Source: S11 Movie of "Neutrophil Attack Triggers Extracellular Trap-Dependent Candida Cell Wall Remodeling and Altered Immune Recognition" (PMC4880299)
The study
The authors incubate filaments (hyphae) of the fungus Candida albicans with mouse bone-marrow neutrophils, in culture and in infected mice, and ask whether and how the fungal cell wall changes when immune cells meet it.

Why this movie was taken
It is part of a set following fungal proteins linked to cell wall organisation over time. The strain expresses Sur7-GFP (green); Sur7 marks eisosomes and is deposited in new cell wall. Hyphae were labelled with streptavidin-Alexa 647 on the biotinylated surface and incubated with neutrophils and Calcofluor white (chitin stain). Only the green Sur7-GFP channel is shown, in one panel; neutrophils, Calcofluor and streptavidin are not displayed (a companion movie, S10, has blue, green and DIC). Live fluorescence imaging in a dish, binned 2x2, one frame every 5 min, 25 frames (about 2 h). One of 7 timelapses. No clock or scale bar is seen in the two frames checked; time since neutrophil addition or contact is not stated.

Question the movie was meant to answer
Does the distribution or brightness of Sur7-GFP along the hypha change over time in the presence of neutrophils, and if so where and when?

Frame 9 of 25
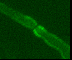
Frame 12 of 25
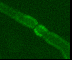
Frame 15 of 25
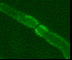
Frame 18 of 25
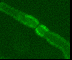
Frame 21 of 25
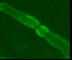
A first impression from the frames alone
The collar stops at a pre-existing neck and leaves a Sur7-poor seam. Frames show the collar ending abruptly at about the same distance from the junction on both flanks. A dark seam crosses the cell there around frames 14 to 16 and again at frame 24. The neck was present from the start, so the boundary predates the enrichment. Inference: the neck may carry a diffusion or insertion barrier, such as a septin ring, a former septation or growth-pause site, or a curvature that eisosomes avoid. Out-of-focus curved membrane could also give a seam.

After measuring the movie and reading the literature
Sur7 patch lengthens toward a narrow fungal waist
In one Candida cell near neutrophils, a band rich in the membrane protein Sur7 lengthened over about two hours toward a narrow waist and was still creeping forward when the movie ended, and the faint dark line at the waist is at least partly what a narrower tube would give, so a barrier there has not been shown.

Not testable here: whether anything at the waist acts as a barrier. There is one Sur7 cell, no septin marker, no z-stack and no bleaching, and S10 is the same field.

Candida hyphae attacked by neutrophils lay down chitin locally, and the source paper reports that Sur7 gathers there early (Fig 6H-I). The first reader proposed that in this cell the Sur7 collar stops at an old neck, marked by a Sur7-poor seam.

The neck is real: the outline narrows from about 12 to 9 pixels from frame 2 onward, with a matching notch in DIC. The two flanks of the lower collar end at nearly the same place.

The collar did not begin at the neck. Its half-maximum edge was 6-6.5 pixels short in frames 2-5 and 2-2.5 pixels short in frames 22-25. It slowed, but enrichment of the near shoulder was still rising at the end, so a hard stop is not shown. Blurring late frames moves the edge by no more than half a pixel, so softer early focus is not the reason. Calcofluor edges move much less than Sur7, but the faint Calcofluor tail reaches the neck from the start, so I do not claim that Sur7 outruns chitin.

The seam is weaker than described. The midline shows no gap in any of 24 frames, although the same measure finds the septal gap. The flanks do dip, already before the collar arrives. In widefield, a uniformly coated tube of this outline gives the observed total and midline; only the lower flank is lower than predicted. But the authors used an optical-sectioning microscope or a Nikon, without saying which for this movie. With sectioning tuned to the distal cell, a uniform coat predicts more signal at the neck than is seen, leaving a possible deficit of roughly 10-30%. Geometry therefore explains part of the seam, perhaps all; a partial Sur7 deficit is not excluded.

Against a barrier or scar: the front keeps creeping, no Calcofluor maximum lies at the neck whereas septa are sharp bands in Fig 2A, and Sur7 patches are described as immobile. Against a rule that collars end at necks: the sister collar, one of two, ends on its upper flank without one.

The nearest work is the source paper itself; it plots mean intensity only. What is left as new is one cell in which the enriched zone lengthens toward a waist. Z-stacks with a septin marker in several cells would decide whether the waist matters.

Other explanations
1. Eisosomes avoid saddle curvature, giving a partial Sur7 deficit at the waist. For: residual deficit under the optical-sectioning model, and the low lower flank; dip present throughout. Against: widefield geometry fits total and midline without it. About 18%. Test (z-stack) cannot be run.

2. Barrier at the waist (septin ring). For: front slows near the waist on both flanks. Against: front and margin still rising at the end; Sur7 present in the waist; Sur7 patches are described as stable and immobile in PMC2887802, so lateral diffusion is a weak route. About 7%. Tests (septin marker, photobleaching) cannot be run.

3. Former septation or growth-pause site. For: waist is old. Against: no Calcofluor maximum at the waist in 0 of 6 time blocks (weak maxima at s=42-42.5 in 2 of 6, beyond the waist), whereas the paper's septa are sharp bands (Fig 2A). Caveat: DIC is offset about 3 px from green and blue alignment is unknown, so those two could matter. About 7%.

4. Focus or drift artefact produces the advance. Against: blur test at most 0.5 px. Drift is about 6 px but edges are taken relative to the waist. About 5%.

The remaining few percent is for readings not listed.

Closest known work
Nearest: PMC4880299 (source, opened). Same: Sur7 enriched at chitin sites after neutrophil attack. Left as new: in one cell, the enriched zone lengthens outward toward a waist over time.

PMC5753163 (opened): review citing the source for Sur7 at neutrophil attack sites, and describing septin barriers. Differs: no Sur7 boundary at a hyphal waist.
PMC3285718 (opened): septins restrict membrane proteins at bud necks. Differs: true bud necks.
PMC2887802 (opened): Sur7 patches stable and immobile. Differs: no neutrophils.
PMC9964885 (opened): eisosome protein enriched at septa of mature Neurospora hyphae. Same: enrichment next to a septum. Differs: species, protein, no attack.
PMC12135512 (opened): caspofungin-induced septin/PI(4,5)P2 patches. Differs: drug, no Sur7.
Not opened: PMC4557417, PMC6345494.

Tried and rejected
- Midline gap: absent, with a working positive control.
- Seam confined to frames 14-16 and 24: dip present throughout.
- My earlier claim that Sur7 spreads beyond a fixed chitin zone: withdrawn as threshold-dependent. The Calcofluor half-maximum edge moves s=33 to 34.5-35.5, the 25% edge 35 to 36.5-37, and the 10% edge already lies at 38.5-39, near the waist, from the start. What remains is that the Calcofluor edge moves 0.5-2 px in s while the Sur7 half-maximum edge moves about 5 px in s.
- My earlier claim that the front halts: withdrawn; it is slow but still rising.
- My earlier claim that widefield geometry settles the seam: weakened, because an optical-sectioning model fitted to the distal cell does not fit the waist.
- Distance to the septum: septum position wanders s=24-27, so the waist is now the reference.
- A fixed threshold of 1.4 x distal moves outward when the core brightens, so half-maximum edges now carry the claim.
- One script failed on syntax and was rerun.

